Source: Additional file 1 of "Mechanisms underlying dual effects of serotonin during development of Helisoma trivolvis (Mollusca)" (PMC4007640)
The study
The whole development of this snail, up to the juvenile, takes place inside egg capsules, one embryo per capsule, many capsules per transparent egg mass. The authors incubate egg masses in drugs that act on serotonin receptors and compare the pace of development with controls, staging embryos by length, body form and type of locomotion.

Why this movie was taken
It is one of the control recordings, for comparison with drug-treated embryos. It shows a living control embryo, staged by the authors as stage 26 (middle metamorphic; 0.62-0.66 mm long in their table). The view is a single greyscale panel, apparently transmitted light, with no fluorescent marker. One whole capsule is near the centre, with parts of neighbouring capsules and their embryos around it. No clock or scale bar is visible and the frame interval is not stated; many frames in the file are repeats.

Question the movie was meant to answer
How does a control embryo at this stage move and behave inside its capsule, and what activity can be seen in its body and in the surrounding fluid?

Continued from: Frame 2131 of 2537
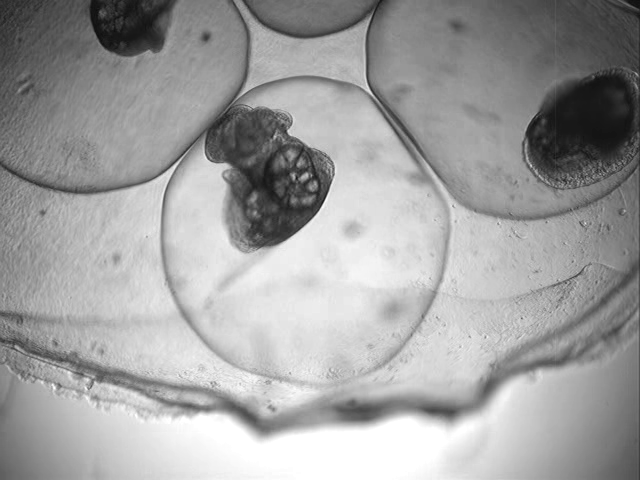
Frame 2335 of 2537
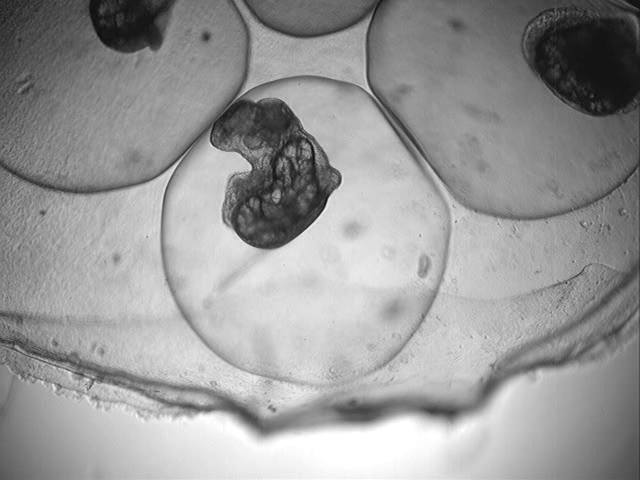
The central embryo swings its visceral mass toward the capsule wall and then back again, while its head-foot stays almost in place. This fits bending at the neck by neck or columellar muscle better than foot gliding alone, although the animal rolls as well and that may exaggerate the swing. As it rolls, the notch beside the head-foot opens, and the two clusters of albumen-laden cells spread apart, then join through intervening cells into one curved band. This again supports connected lobes of the developing digestive gland. A pointed mantle or shell corner emerges on the opposite flank. The embryo then nearly rests, with its neck drawn out.

The fluid now circles steadily the other way: specks again run from the notch side, round the visceral mass, to the back, but the notch has changed sides. The current has reversed with the embryo, strong evidence that the embryo's own surface, probably its cilia, drives it. The clump, back in focus, descends along the wall against these specks, so it is either sinking or in a return flow at another depth.

The freer neighbour tilts slowly, then turns faster and travels along its far wall, consistent with another bout of ciliary drive. The other barely moves, yet particles come and go in its fluid.

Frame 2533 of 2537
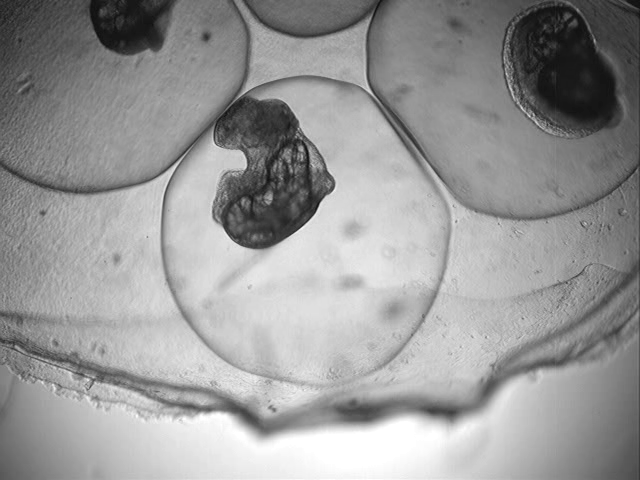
The central embryo flexes at the neck while its head-foot stays almost fixed at the capsule wall. Its visceral mass swings toward the head-foot side, narrowing the notch, then returns, holds, and swings that way again. Such reversals around a still head-foot fit neck or columellar muscle better than one-way ciliary gliding, although a small roll also changes how the albumen-laden cells overlap.

Fine specks go on circling from the notch side, round the visceral mass, to the back, through both the flexing and the hold, so the probable ciliary pump works independently of neck bending. The clump leaves the wall, turns from upright to lying flat, and travels inward against the specks, fastest at the end as it blurs. This sideways path makes settling a weaker explanation for its earlier descent and favours a return flow at another depth.

The freer neighbour tilts and rolls away from its far wall, quickly at first, then more slowly. Albumen-laden cells reappear late inside a broad granular rim, supporting mantle with young shell as their covering. The other barely moves.

This control thus combines probable gliding, muscular flexing and steady fluid circulation; no heartbeat could be resolved.

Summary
Each snail embryo lives in its own fluid-filled capsule, where foot cilia, muscle and fluid currents probably act together; no cilia or muscle fibres are resolved. The central embryo has a head-foot with a probable eye, a visceral mass packed with probably albumen-laden cells, and a mantle or young shell edge. Until about frame 781 it alternates pauses with rolls, head-foot beside one stretch of wall. By 1087–1141 it leaves that stretch and rolls into a compact, mostly end-on view, then lengthens and returns to profile by 1279. From 1429 its head-foot creeps along the wall while the body rolls, including about half a turn over 2047–2131. Around 1579–1669, and again over 2131–2533, the visceral mass swings about a nearly still head-foot, which suggests neck or columellar muscle. Fine specks circle the capsule through pauses and movement alike, and their direction reverses when the embryo turns over (near 150, 1570 and 2140). One neighbour circles its capsule in bouts, notably 1669–1759; another mostly stays still. Times are frame numbers only, because the interval is unknown.

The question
The movie answers partly. This control embryo moves intermittently: it rolls and creeps with its head-foot beside the wall (1279, 1429, 2047–2131), and flexes between head-foot and visceral mass (1669, 2335–2533). This fits gliding assisted by muscle better than steady free rotation, although wall attachment is unproven; in a companion recording of a control at the same stage, an embryo leaves the wall and swims in circles. The fluid is clearly pumped: specks sweep from the notch side, round the visceral mass, to the embryo's back, and do so while the body is nearly still (300–430). Larger particles and the clump sometimes go the opposite way (1286–1356, 2335–2533), probably in a return flow at another depth. Cilia are the likely cause, but are not seen. No heartbeat or swallowing was resolved. Unknown frame timing prevents absolute speeds or rates, and one embryo cannot define normal pace.

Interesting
1. The embryo returns to one wall region: its head-foot lies there in frames 1, 1579 and 2533, despite ample free space. Mucus adhesion, a favoured grazing site or a light or oxygen gradient could explain this. The return is clear; the cause is a guess. Track several embryos while rotating the light or egg mass, and label mucus.

2. The current keeps one sense relative to the body. It flips when the embryo turns over and parts up both flanks when the notch is out of profile (1700–1885). A ciliated surface fixed to the body, perhaps on the foot or mantle edge, would do this; convection in the capsule would not. In younger Helisoma embryos serotonergic neurons raise ciliary beating in low oxygen, which stirs the fluid (PMC7017327), so an anchored embryo may still ventilate its capsule. The reversals are clear; the ciliary source is likely. Film cilia at high speed with tracer beads, and change oxygen or relax muscle.

3. Capsule mates differ strongly: one circles, one glides and flexes, one hardly moves. They may differ in stage, health or contact with the wall, or simply take turns being active. The difference is clear; its meaning is uncertain. Film longer with a known interval, and stage each embryo afterwards by length and anatomy.

